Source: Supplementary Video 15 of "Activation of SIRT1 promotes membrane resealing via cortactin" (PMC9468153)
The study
The authors injure the plasma membrane of cultured muscle cells with a laser and test whether the deacetylase SIRT1, the SIRT1 activator resveratrol and the actin-binding protein cortactin have a role in the cell's response.

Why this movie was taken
It belongs to a set (Videos 13-16) testing a SIRT1 inhibitor (Ex527) and Sirt1 siRNA in C2C12 mouse myoblasts expressing actin-GFP (green, reports actin). From the order of the files this is probably the control siRNA cell (48 h) of the siRNA pair, but no label confirms the treatment. Single panel, confocal. A 1 x 1 µm area at the cell edge was irradiated with a 405 nm laser, 15 times over about 20 s. Methods give images every 5 s before and after injury, and also during or just after the irradiation; the exact time of each frame is not stated. No clock or scale bar is visible in the frames supplied. The white square is not explained; it may mark the region around the injury.

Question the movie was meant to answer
Does the actin-GFP signal at and near the injured cell edge change after laser injury, and if so how, where and when?

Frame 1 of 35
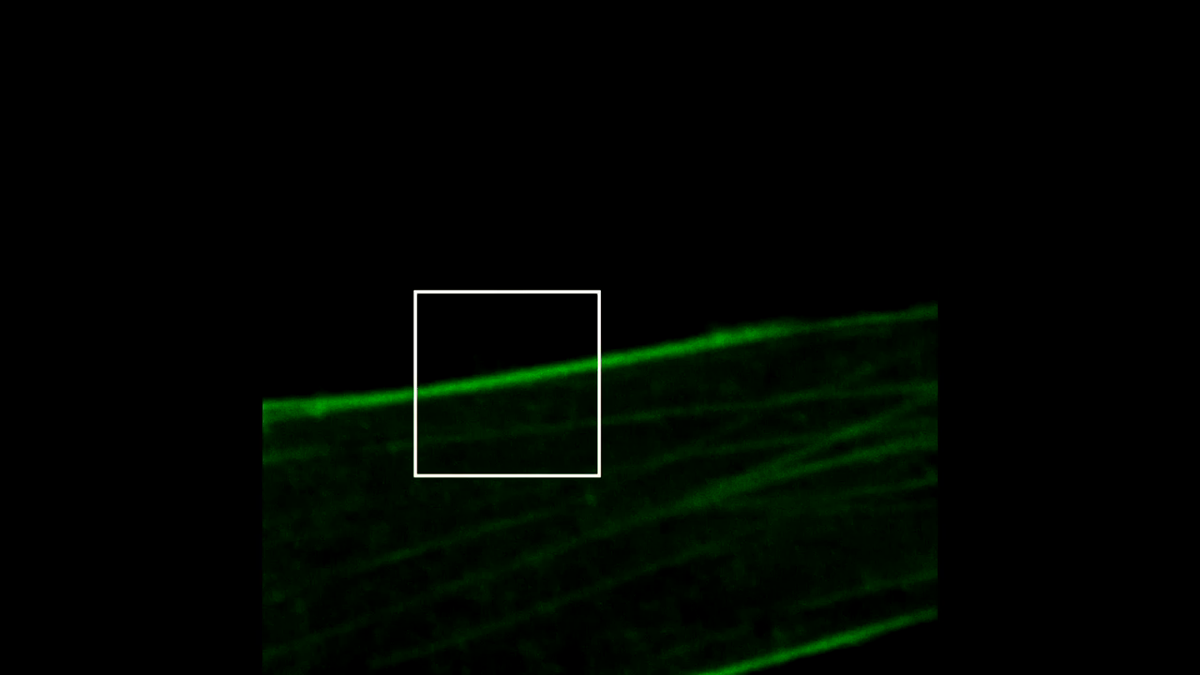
The myoblast holds its elongated shape with bundled actin. A strong cable runs along the free edge, a second lines the opposite edge, and thinner stress fibres cross the interior roughly along the cell's long axis, some converging into a shared bundle. In other adherent cells such bundles are cross-linked filaments, usually carrying myosin II tension between adhesions, with the cortex supporting the membrane above them. The dim actin-GFP between the fibres probably combines unpolymerised actin with fine meshwork too thin to resolve, a pool from which new filaments could be built.

The laser will breach the membrane at this edge. In other cells, calcium entering through such a wound triggers local cortical disassembly, vesicle fusion and then actin reassembly around the hole, with cortactin promoting branched Arp2/3 networks. The study asks whether SIRT1, which can deacetylate cortactin, supports this response; this is probably the control siRNA cell.

For now the edge appears uninjured: the cable passes through the boxed region without a break, and actin-GFP forms no local patch, bleb or protrusion there. This is most likely the pre-injury baseline. Because actin-GFP reports actin rather than membrane, an intact cable suggests but does not prove a sealed membrane.

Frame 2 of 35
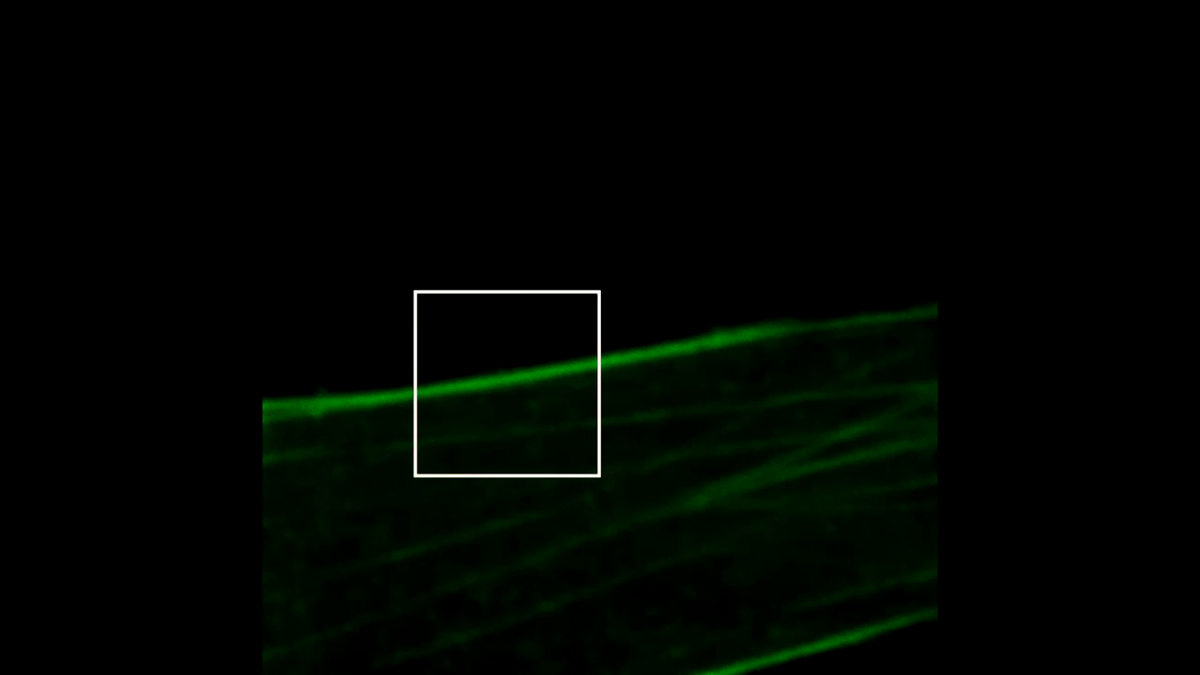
The myoblast's actin architecture holds steady over this interval, with no sign yet of a wound response. The edge cable still runs unbroken through the boxed region at about the same position and thickness, and the interior stress fibres keep their paths and their shared bundle. That stability fits bundles held under balanced tension between adhesions. Individual actin subunits may still be exchanging within them, which actin-GFP at steady state would not reveal.

The interior fibres and the pool between them look slightly smoother and fainter, but this occurs across the cell rather than near the box, so it is more likely imaging variation or slight bleaching than depolymerisation. A tiny, faint bump on the edge outside the box is too weak to call a protrusion. The cell is therefore probably still at its pre-injury baseline, although an injury too recent to have altered actin cannot be excluded.

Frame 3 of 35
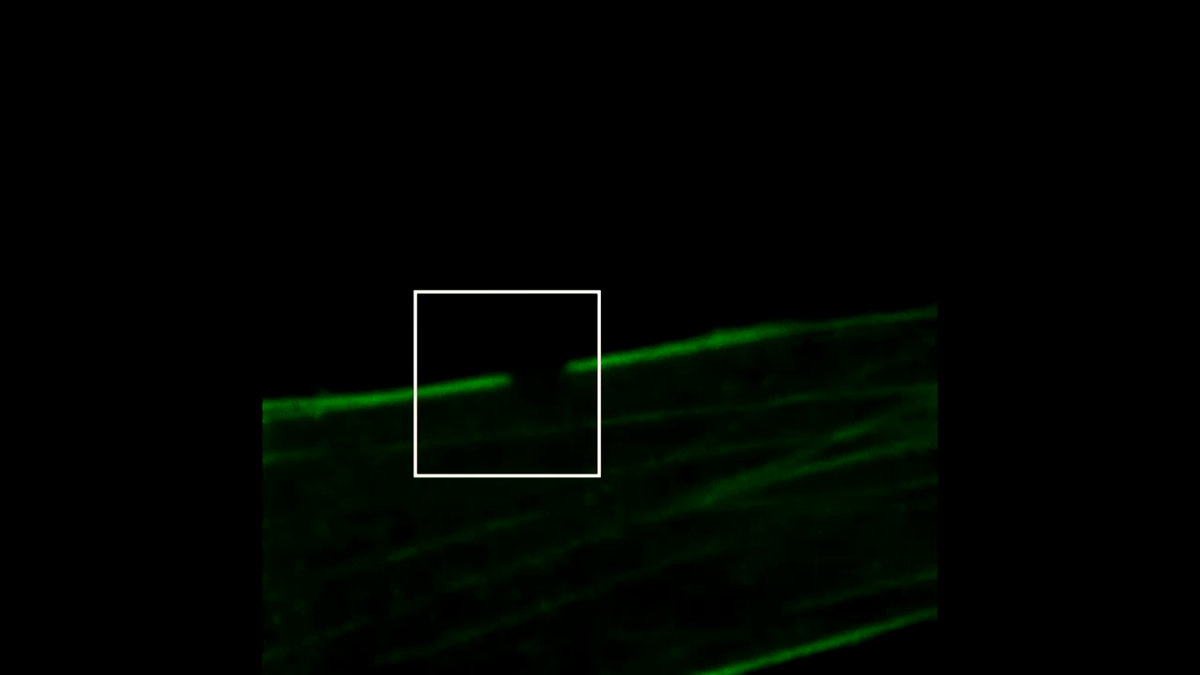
The laser has now hit the myoblast's edge: the actin cable, unbroken one frame ago, has a short, sharply bounded gap inside the box, and the dim actin-GFP just beneath it has faded too. This supports reading the first two frames as baseline.

The loss probably combines bleached GFP with real damage to filaments and cortex. In other wounded cells, inflowing calcium can also drive disassembly of cortical actin, mainly through calpain proteases (PMC8509258). One frame cannot separate these, because a bleached but intact cable would look the same. Both stumps stay on the cable's former line, without curling or obvious thickening. That does not rule out a cut cable under tension: stumps recoiling along their own axis would keep this line, and if the roughly 20 s irradiation falls between these two frames, a fast recoil could already be over.

No actin has visibly gathered at the stumps or in the gap, where the edge line carries no more signal than the cytoplasm beneath, so the repair response has not yet appeared in this signal. The thin fibre below largely persists, so the damage is local. Actin-GFP alone cannot show whether the membrane is open.

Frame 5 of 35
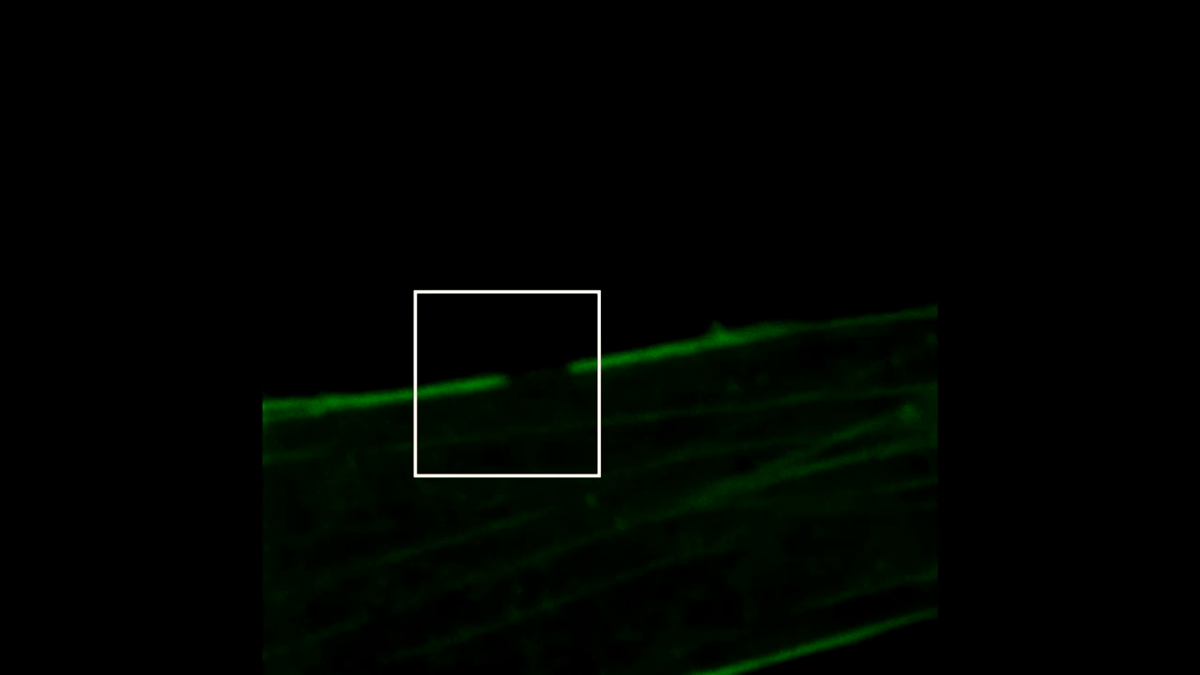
The injured edge has not yet begun to rebuild its cable: the gap persists and no actin collects at either stump. Both stumps have drawn back from each other by small, even steps, widening the gap by about a tenth. That could be filament loss at the ends or relaxation of a tensioned cable; it is far short of a snap-back.

The dim actin-GFP beneath the gap is partly restored within one frame, and a faint trace now follows the edge line across it. Unbleached actin subunits probably diffused in from neighbouring cytoplasm, which takes only seconds, so this need not mean new filaments. The missing cable, by contrast, would need polymerisation or subunit exchange to return; in other cells stress-fibre actin exchanges with a time constant of about 5 min (PMC9639824).

Along the edge outside the box, a small pointed actin-rich protrusion has grown, and a spot has appeared beside an interior stress fibre. Both lie well away from the wound, so they may be ordinary remodelling; a link to the injury is unproven.

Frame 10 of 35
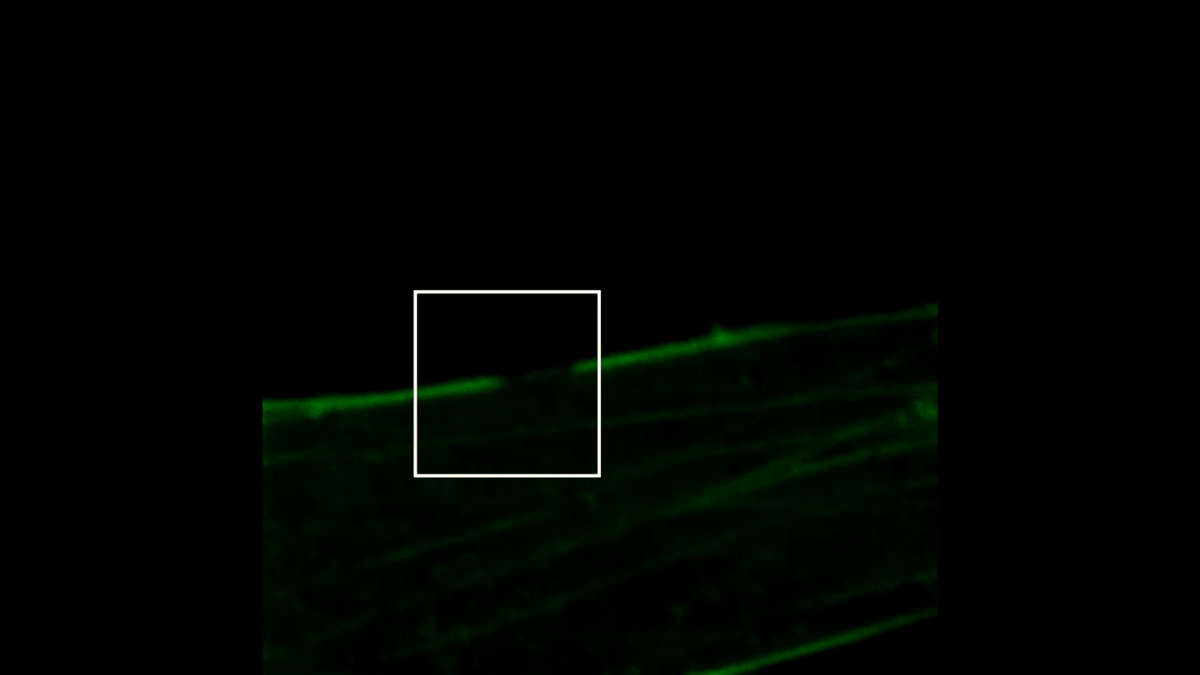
The myoblast begins to recover a little actin along the wounded edge while its cable keeps shortening. The trace across the gap roughly doubles above the cytoplasm beneath it, to about a tenth of the cable's strength, even as the cable itself dims by about a tenth from bleaching. Exchange of bleached subunits in surviving filaments or sparse new cortex could supply it; it is still no dense repair patch.

The stumps go on retreating by small steps, and the gap is now about a quarter wider than when it opened. The freshly vacated strips next to the stumps stay dark. Exchange should refill a gap rather than widen it, so bleaching alone explains this poorly. Gradual filament disassembly at the ends, perhaps driven by calcium, or viscoelastic retraction of a tensioned cable would fit: in other cells cut stress fibres are followed for up to 80 s to reach their plateau (PMC4559901), so about 25 s at 5 s per frame does not exclude recoil. The edge protrusion beyond the wound stays in place, so the cable is not sliding as a whole.

Far from the wound, the actin spot at the stress-fibre end fades while a larger focus appears beside it, brightens and turns grainy. This is probably local actin turnover, perhaps at an adhesion or vesicle; nothing ties it to the injury.

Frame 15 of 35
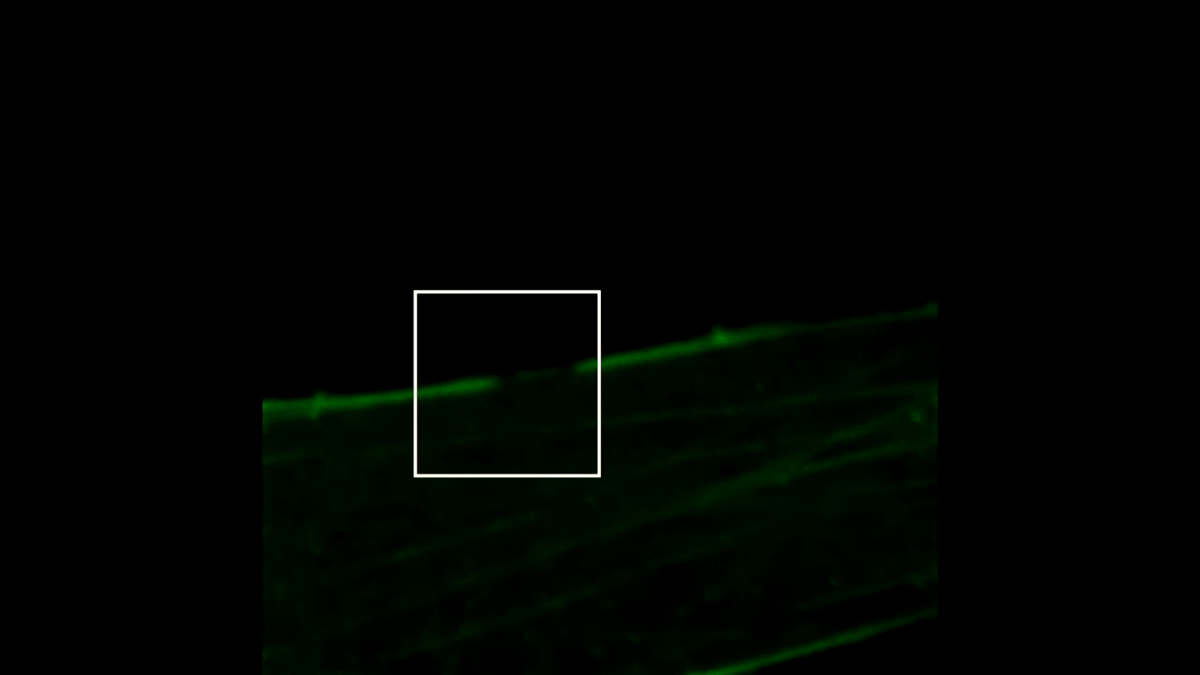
The myoblast keeps its edge cable open, and the stumps still retreat but more slowly: the gap widens by only about 6% over these five frames. Whatever shortens the ends, disassembly or viscoelastic retraction, is losing pace.

The trace across the gap brightens mainly in a short segment near one stump, reaching about 15% of the cable's strength, while the narrow strips beside both stumps remain dark. The amount is close to what exchange alone would give a bleached bundle after about 60 s, using a turnover time of about 5 min (PMC9639824), so bleaching still cannot be excluded as part of the loss. Its patchiness fits less well, since bleached stress fibres in that work recover evenly along their length. Sparse cortex reassembling locally is therefore possible, but no dense actin patch forms.

Away from the wound, the grainy focus disperses over a few frames and a smaller spot appears nearby, which supports transient local turnover. A second small actin-rich projection now emerges from the edge on the other side of the wound, again without a demonstrated link to injury.

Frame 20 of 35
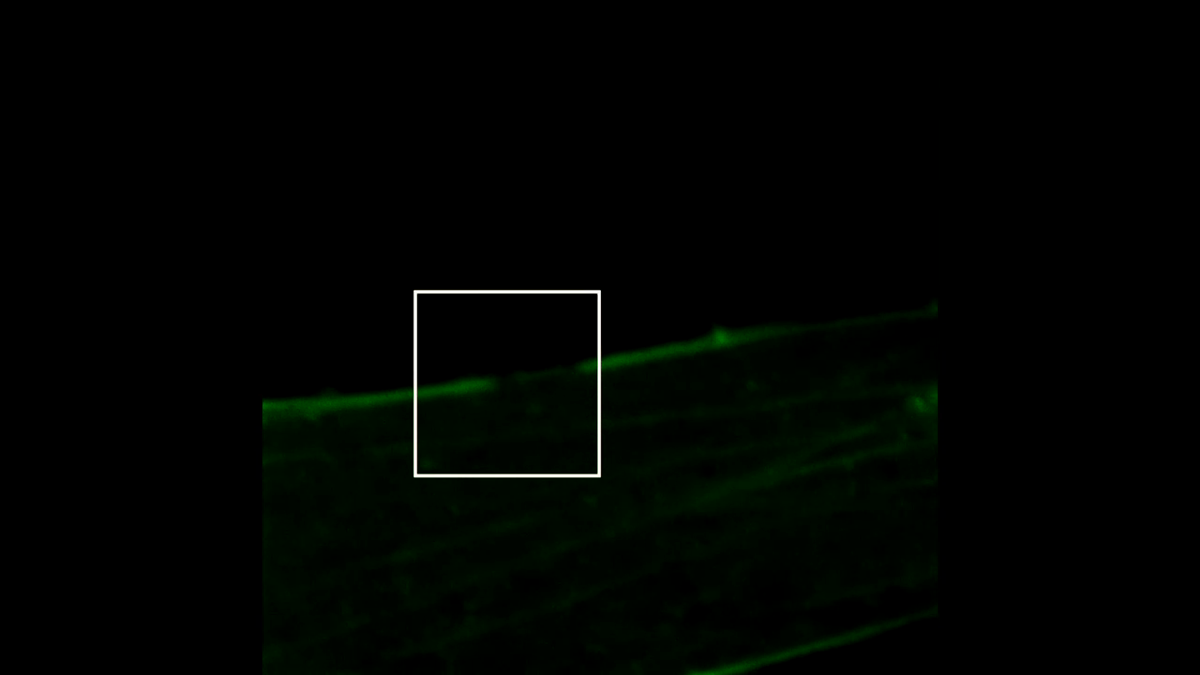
The myoblast's wound edge is close to a standstill but not yet there: the stumps creep a little further, widening the gap by about 7%, and the thin trace between them keeps gaining slowly on the fading cable, to nearly a fifth of its strength. The trace is still strongest in the segment near one stump and has reached toward the other. Slow subunit exchange in surviving filaments or sparse new cortical polymerisation would both fit; neither has rebuilt a bundle, and the stumps have not thickened. Late in the interval a faint actin spot appears beneath the gap, too weak and isolated to call recruitment.

Actin assembly is clearly active elsewhere. At the distant stress-fibre end, the small spot brightens quickly, takes on a ring-like outline, then spreads into a broader, dimmer cluster. Recurrence at this site suggests repeated cycles of assembly and disassembly, perhaps around a vesicle or a podosome-like adhesion. The nearby fibre tip fades slightly as this happens, possibly through local remodelling. The newer edge projection flattens while the older one persists, so the newer one was transient.

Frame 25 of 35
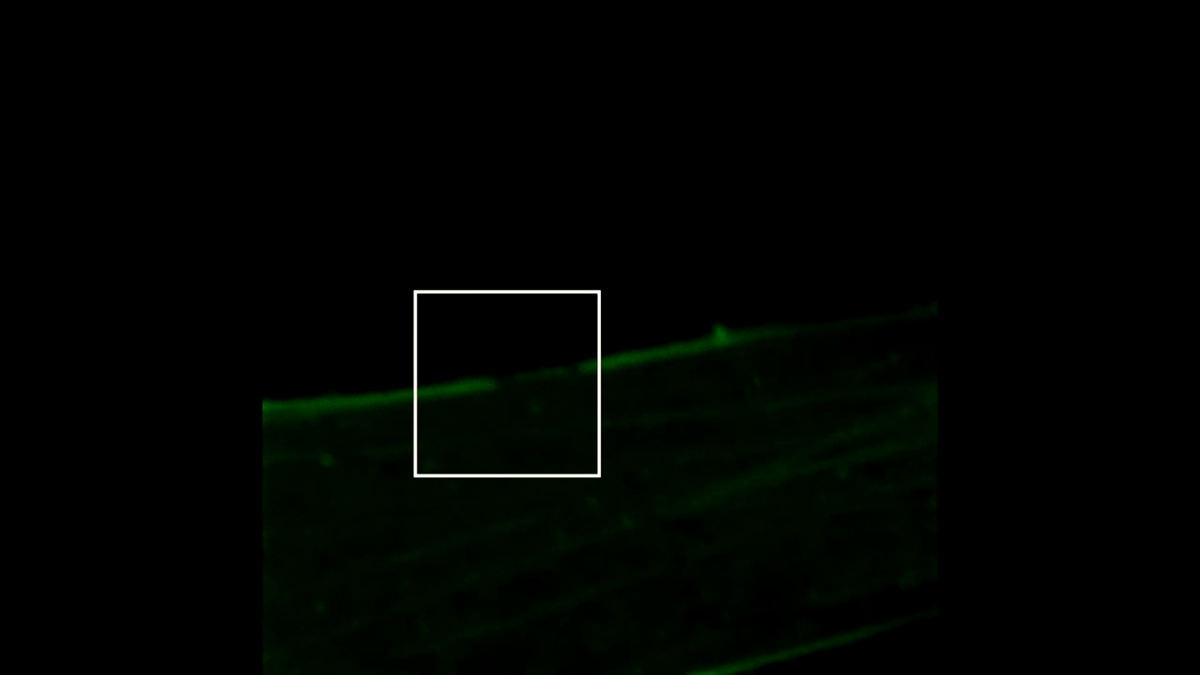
The myoblast now adds actin to a second part of its wounded edge: the trace near the other stump brightens by about a third within a few frames and becomes nearly continuous, while the cable fades by about an eighth. The trace reaches about a quarter of the cable's strength. Appearance first near one stump and later near the other suggests local cortical assembly, or filaments moving into focus, more than even exchange along a bleached bundle. The step is partly sudden and comes as the cytoplasm in parts of the cell brightens slightly, so a small focus change may contribute.

The stumps have essentially stopped and the gap keeps its width, so the cable itself is not rebuilt. The spot beneath the gap brightens midway through the interval and then weakens without moving to the edge. It is probably a real small actin structure but gives no evidence of a repair patch.

At the distant stress-fibre end, the actin cluster shifts outward, briefly concentrates at the limit of the view, then fades almost completely. This displacement fits a travelling assembly-disassembly front or a moving vesicle better than a fixed adhesion, though it may simply have left the field or focal plane. A new actin spot appears in the interior late on, while the older edge projection persists and sharpens. Actin assembly therefore probably continues elsewhere, so the unrebuilt cable is unlikely to reflect a cell-wide loss of polymerisation.

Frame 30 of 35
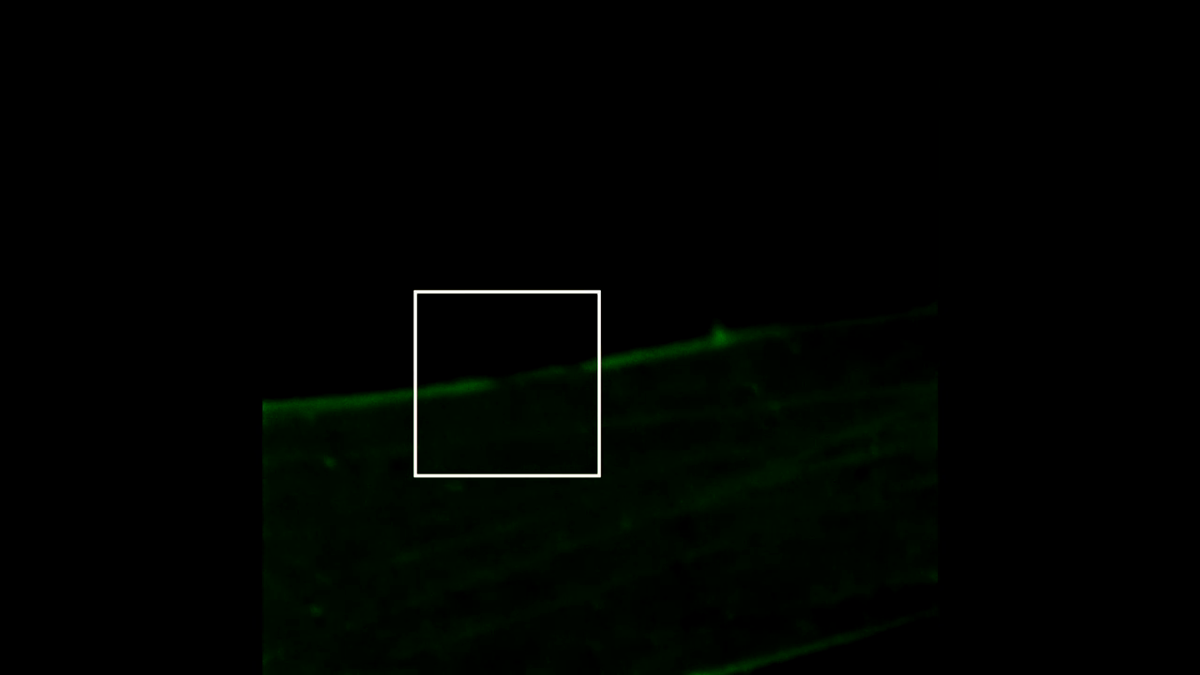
The myoblast goes on gaining actin slowly along the wounded edge: the trace strengthens further, reaching about a third of the cable's strength, while the cable, the opposite edge cable and the stress fibres all dim. Opposite trends make bleaching an unlikely source of the trace. Since stress-fibre actin in other cells turns over in about 5 min (PMC9639824), a gain of this size after roughly 135 s needs no special repair burst. Exchange or modest new cortical assembly is enough, though the cytoplasm in part of the cell has also brightened, so focus may add a little. The trace remains thin, without a dense patch or a bundle.

The stumps stay open with at most a few percent more separation, and the strips beside them remain the weakest part of the edge. One stump tip looks slightly softer, but the general fading makes renewed severing unlikely. The faint spot beneath the gap dims over the first two or three frames and is then lost. It was short-lived or left the focal plane, and did not seed a visible repair structure.

Away from the wound, specks and a faint, thin strand appear between the persistent edge projection and the fibre below, then shift from frame to frame. They could be short-lived filaments or moving actin-coated vesicles. The interior spots stay nearly in place, so they are probably more stable assemblies, perhaps small adhesions.

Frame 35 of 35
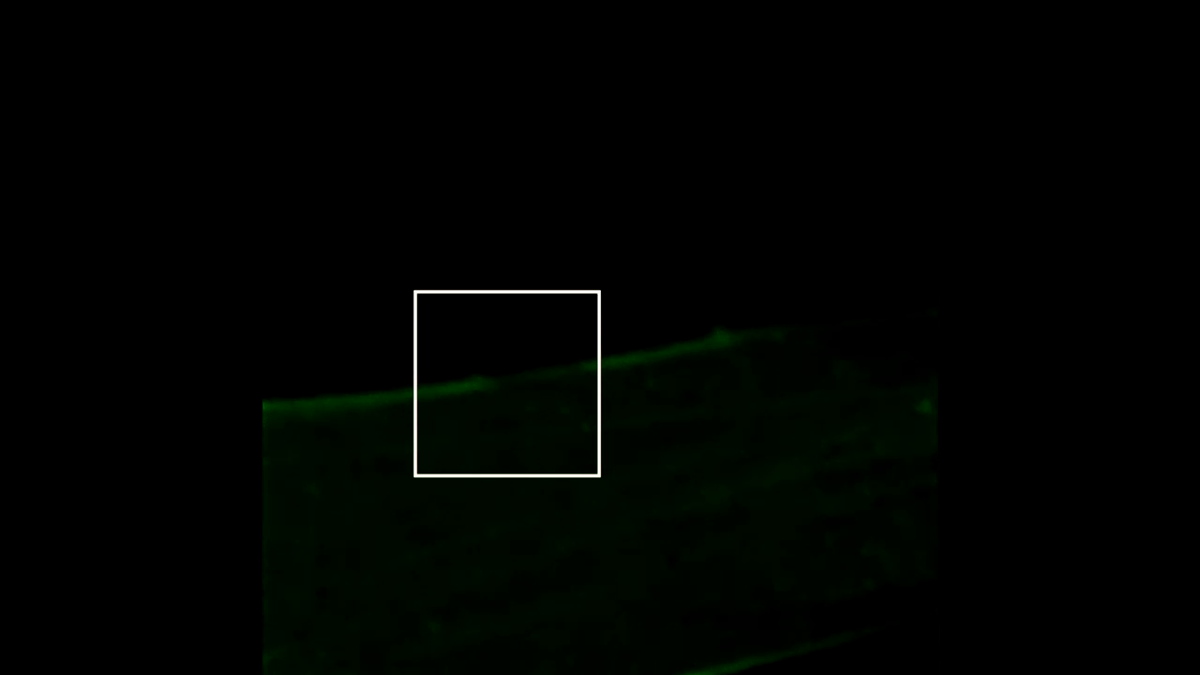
The myoblast ends the movie without rebuilding its edge cable. The gap keeps its width and the trace across it stops gaining: it holds until about frame 32, then becomes smoother and dims roughly in step with the cable over the last frames. One stump forms a slight knob in the last two frames. The stress fibres, interior spots and opposite edge cable all blur and fade at the same time, so a focal shift, with continued bleaching, probably explains the smoothing and perhaps the knob. Neither new assembly nor fibre disassembly can be inferred from these frames.

Away from the wound, the edge projection flattens, a spot appears briefly beneath the fading end of the cable, and a brighter one arises near the earlier actin cluster, consistent with continuing local turnover.

Overall, laser injury caused a sharp local actin-GFP loss and a slow widening of the cable gap by roughly half. A thin edge trace then recovered gradually to about a third of the dimming cable, with no dense repair patch over about 160 s if frames are 5 s apart. Whether the membrane resealed, or SIRT1 mattered, cannot be judged from this cell alone.

